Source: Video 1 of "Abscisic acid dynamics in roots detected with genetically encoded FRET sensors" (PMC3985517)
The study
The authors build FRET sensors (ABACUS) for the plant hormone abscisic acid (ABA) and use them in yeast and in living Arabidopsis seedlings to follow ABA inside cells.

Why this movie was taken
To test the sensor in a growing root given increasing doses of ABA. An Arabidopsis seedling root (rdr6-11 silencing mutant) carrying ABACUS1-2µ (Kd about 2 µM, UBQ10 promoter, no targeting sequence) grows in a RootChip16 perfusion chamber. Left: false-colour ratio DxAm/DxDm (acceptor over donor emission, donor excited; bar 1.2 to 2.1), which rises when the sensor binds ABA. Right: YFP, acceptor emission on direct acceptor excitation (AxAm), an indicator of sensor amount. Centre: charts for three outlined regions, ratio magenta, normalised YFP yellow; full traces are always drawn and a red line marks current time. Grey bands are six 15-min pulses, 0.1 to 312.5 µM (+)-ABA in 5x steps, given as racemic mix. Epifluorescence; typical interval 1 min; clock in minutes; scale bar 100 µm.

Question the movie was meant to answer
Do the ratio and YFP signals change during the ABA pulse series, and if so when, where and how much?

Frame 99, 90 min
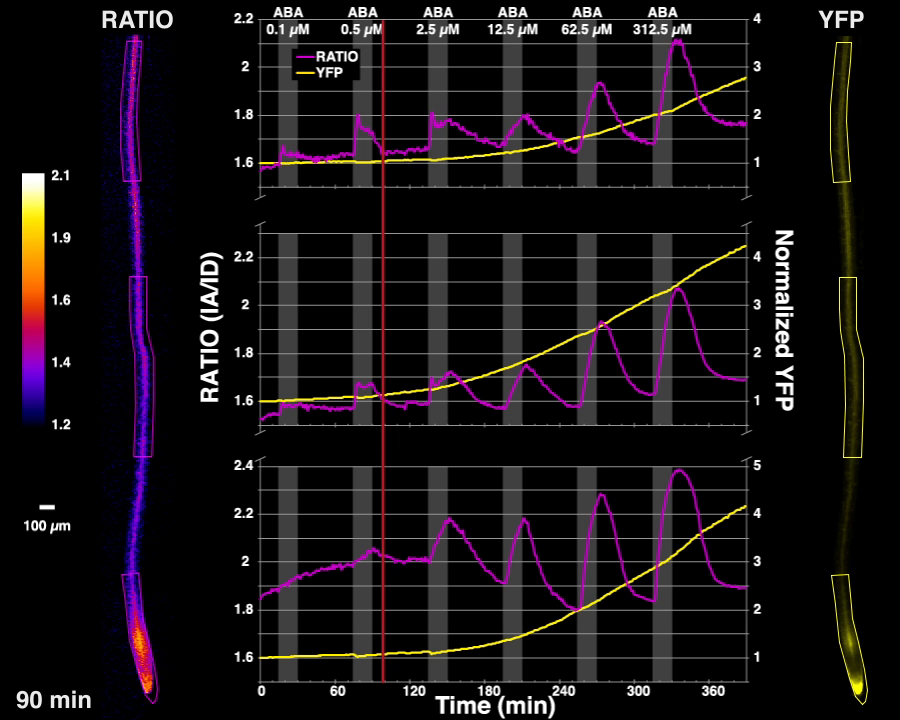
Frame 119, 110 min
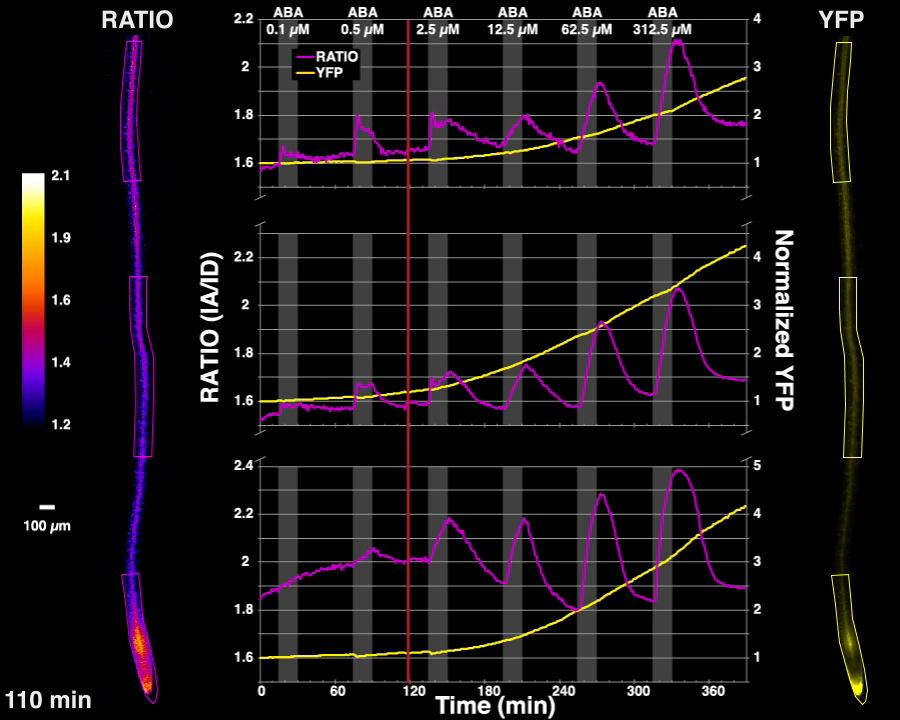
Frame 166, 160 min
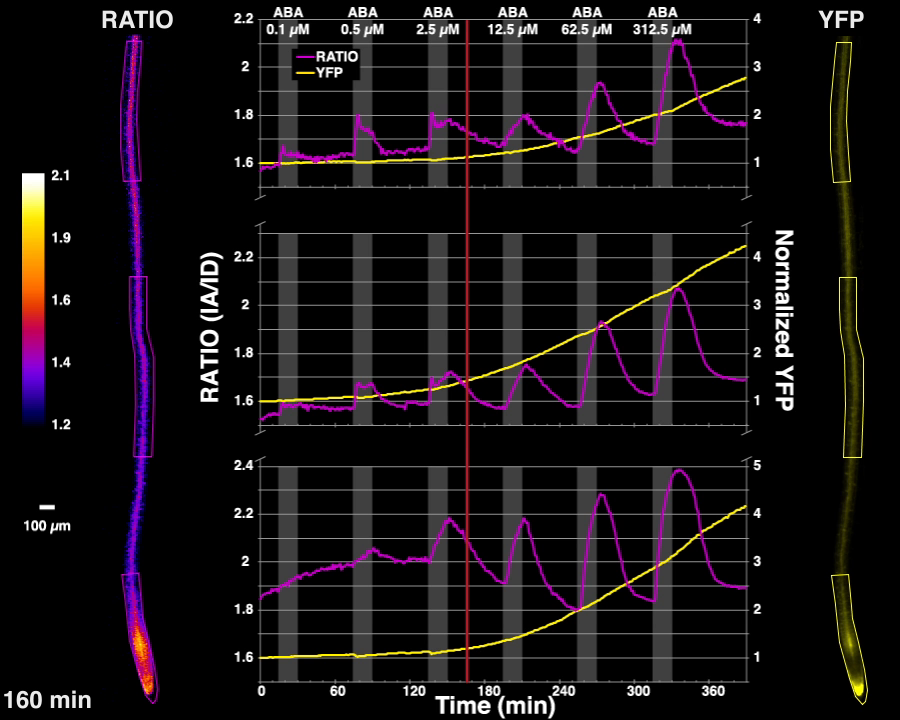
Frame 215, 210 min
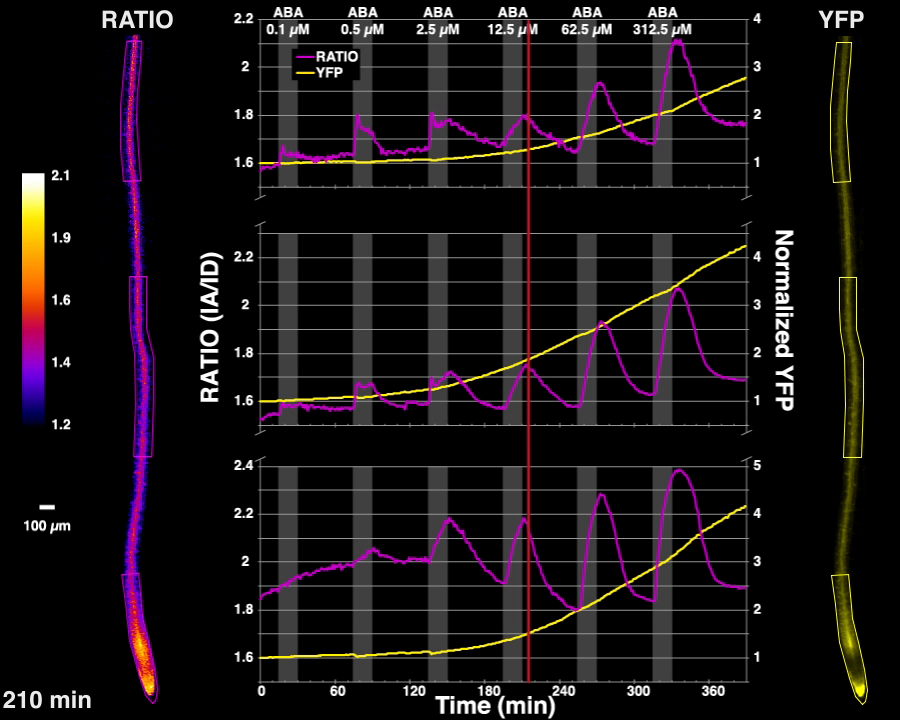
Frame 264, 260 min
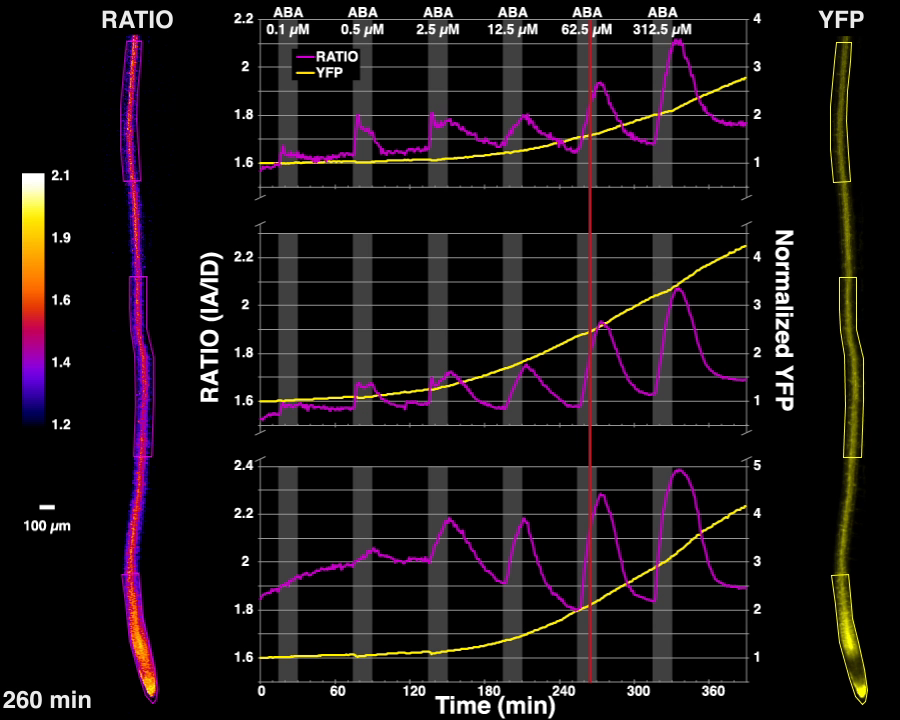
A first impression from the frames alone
The root gains large amounts of sensor after repeated ABA exposure, and the gain does not reverse when ABA is washed out. Seen: normalised YFP is nearly flat at first, bends upward mostly after the 2.5 µM pulse, and reaches about 4.2 in the tip and middle regions and 2.8 in the oldest. It climbs through both loading and clearance, and the initially dim stretch behind the tip fills in. Known: the UBQ10 promoter is generally treated as constitutive, and the readout is direct acceptor excitation, so a FRET change alone should not produce this rise. Inference: ABA may stabilise the PYL1-ABI1 sensor protein, raise its synthesis, or both. Release of residual silencing, light, medium or a slow optical change could also contribute. The middle region began rising before the 2.5 µM pulse, which is the main evidence against a purely ABA-triggered cause.

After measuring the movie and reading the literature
Sensor glow builds up during hormone pulses
Over six hours of hormone pulses, the sensor in one root became about three to four times brighter and stayed bright between pulses; the paper already reports such a rise, its one root with a sensor that cannot bind the hormone brightens too, and no hormone-free root is shown.

A hormone sensor should change its FRET ratio, not its amount. In this one root the ratio rises and falls with each ABA pulse, while the sensor amount, read by exciting the acceptor directly, only climbs. That observation holds. All three charted regions rise, to about 4.15 (tip), 4.25 (middle) and 2.8 (oldest) times the start, and my independent sums of the YFP panel agree where pixels are not clipped. The dim stretch behind the tip gains most in fold terms, 9-15 times, inflated by a very dark baseline; its absolute gain is still about twice that of the oldest tissue. Drift and a uniform lamp or camera change do not explain this.

The causal half is untested: no mock-perfused brightness trace was found, and dose and time rise together. The timing gives less help than the first reader thought. An apparent bend after the 2.5 µM pulse is not robust: it moves with the fit window, and smooth growth fits better in 9 of 9 bands. The rise even slows during the 62.5 µM pulse in 9 of 9 bands, and during the 312.5 µM pulse in 7 of 9. A delayed effect of ABA remains possible, but nothing is locked to its presence.

The source paper already reports the rise. It states about twofold brightening within 6 h after ABA, proposes that ABA stabilises transcripts or polypeptides, and lists this as a drawback.

Its supplement helps with mechanism. All three plotted roots brighten: -80µ about 2.3x, -2µ about 2.85x and the non-responsive control about 2.65x. That control carries K86A, which abolishes ABA binding. By the first reader's own test, ligand stabilisation is unlikely as the main cause, though this rests on one root whose ratio and CFP step oddly at pulses. Literature on the parts does not rescue it: ligand protection is described for PYL8, not PYL1, and ABA with a receptor speeds ABI1 turnover.

What remains is ABA signalling through the plant's own receptors (about 45%) or time, light and chamber effects (about 38%). Late acceleration in all four roots fits either. Rise before the first pulse in two of three supplement roots favours the second. Lost growth dilution may add to the young zone, but the oldest tissue also gains 2.5-2.7x.

Mock-perfused -nr and free-YFP roots in the same chip, with shuffled doses, would decide. The finding is real but in print; the regional detail and the unremarked control are all that is added.

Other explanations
1. Time, light, perfusion or chamber effect on expression or FP maturation, without ABA (about 38%). For: smooth growth in 9 of 9 bands, early rise, pre-pulse rise in 2 of 3 supplement roots, no mock. Against: late acceleration in 4 of 4 roots, though time alone could do this.
2. Ligand stabilisation of the sensor (about 7%). For: ABA protects PYL8 (review). Against: the non-binding K86A sensor rises to about 2.65x, between -80µ (2.3x) and -2µ (2.85x). Caveats: 1 of 1 -nr root; in it the ratio steps down and CFP steps up at pulses, unexplained, so it is not a perfectly inert control. The review calls PYL8 unique in ABA-induced stabilisation; the sensor has PYL1. ABA with PYR1 promotes ABI1 ubiquitination.
3. Loss of growth dilution (about 5% as main cause). For: largest gain behind the meristem; the tip moves only about 9-13 of roughly 665 px. Against: it hardly moved from the start, and the oldest tissue gains 2.5-2.7x.
4. Focus, gain, pH or autofluorescence (about 5%). Against: zone-specific gain and three channels rising. The slowing in pulses could be a small pH or optical effect on top; untested.
5. Release of residual silencing in rdr6-11: untested, would fall under ABA signalling or 1.

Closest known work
PMC3985517 (source, opened): nearest; same rise and same proposed ABA cause. Left as new: only the regional detail in 1 root and the remark that the plotted -nr root argues against ligand stabilisation.
PMC4667695 (opened at passages): ABA raises ABI1 abundance, yet with cycloheximide speeds its loss through PUB12/13; endogenous ABI1, not the sensor's fragment.
PMC8268412 (review, opened at passages): ABA protects PYL8 from CRL4-DDA1; sensor carries PYL1.
PMC10356609 (ABACUS2, opened at passages): RootChip ABA pulses; no sensor gain found in passages read.
PMC3985518 (ABAleon, opened at passages): UBQ10-driven ABA sensor; no comparable rise found in passages read.
PMC3985516 (commentary, opened at passages): not mentioned in passages read.

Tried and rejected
A bend locked to the 2.5 µM pulse: claimed in my first draft, withdrawn, because break time follows the fit window and smooth curves fit better in 9 of 9 bands. The argument that the video root bends earlier because it is ABA-hypersensitive is withdrawn with it. A wave along the root: 20%-rise times (frames 79-209) suggested one, but 10%-of-gain times span only 151-189; no wave claimed. Display scaling, drift, spliced frames and uniform gain change: tested, do not explain the rise. Middle-region slopes after 330 min in a check are a cropping error, not used. My search for the scale bar failed, so tip movement stays in pixels. Searches for UBQ10 or reporter gain under ABA found nothing closer than the source.

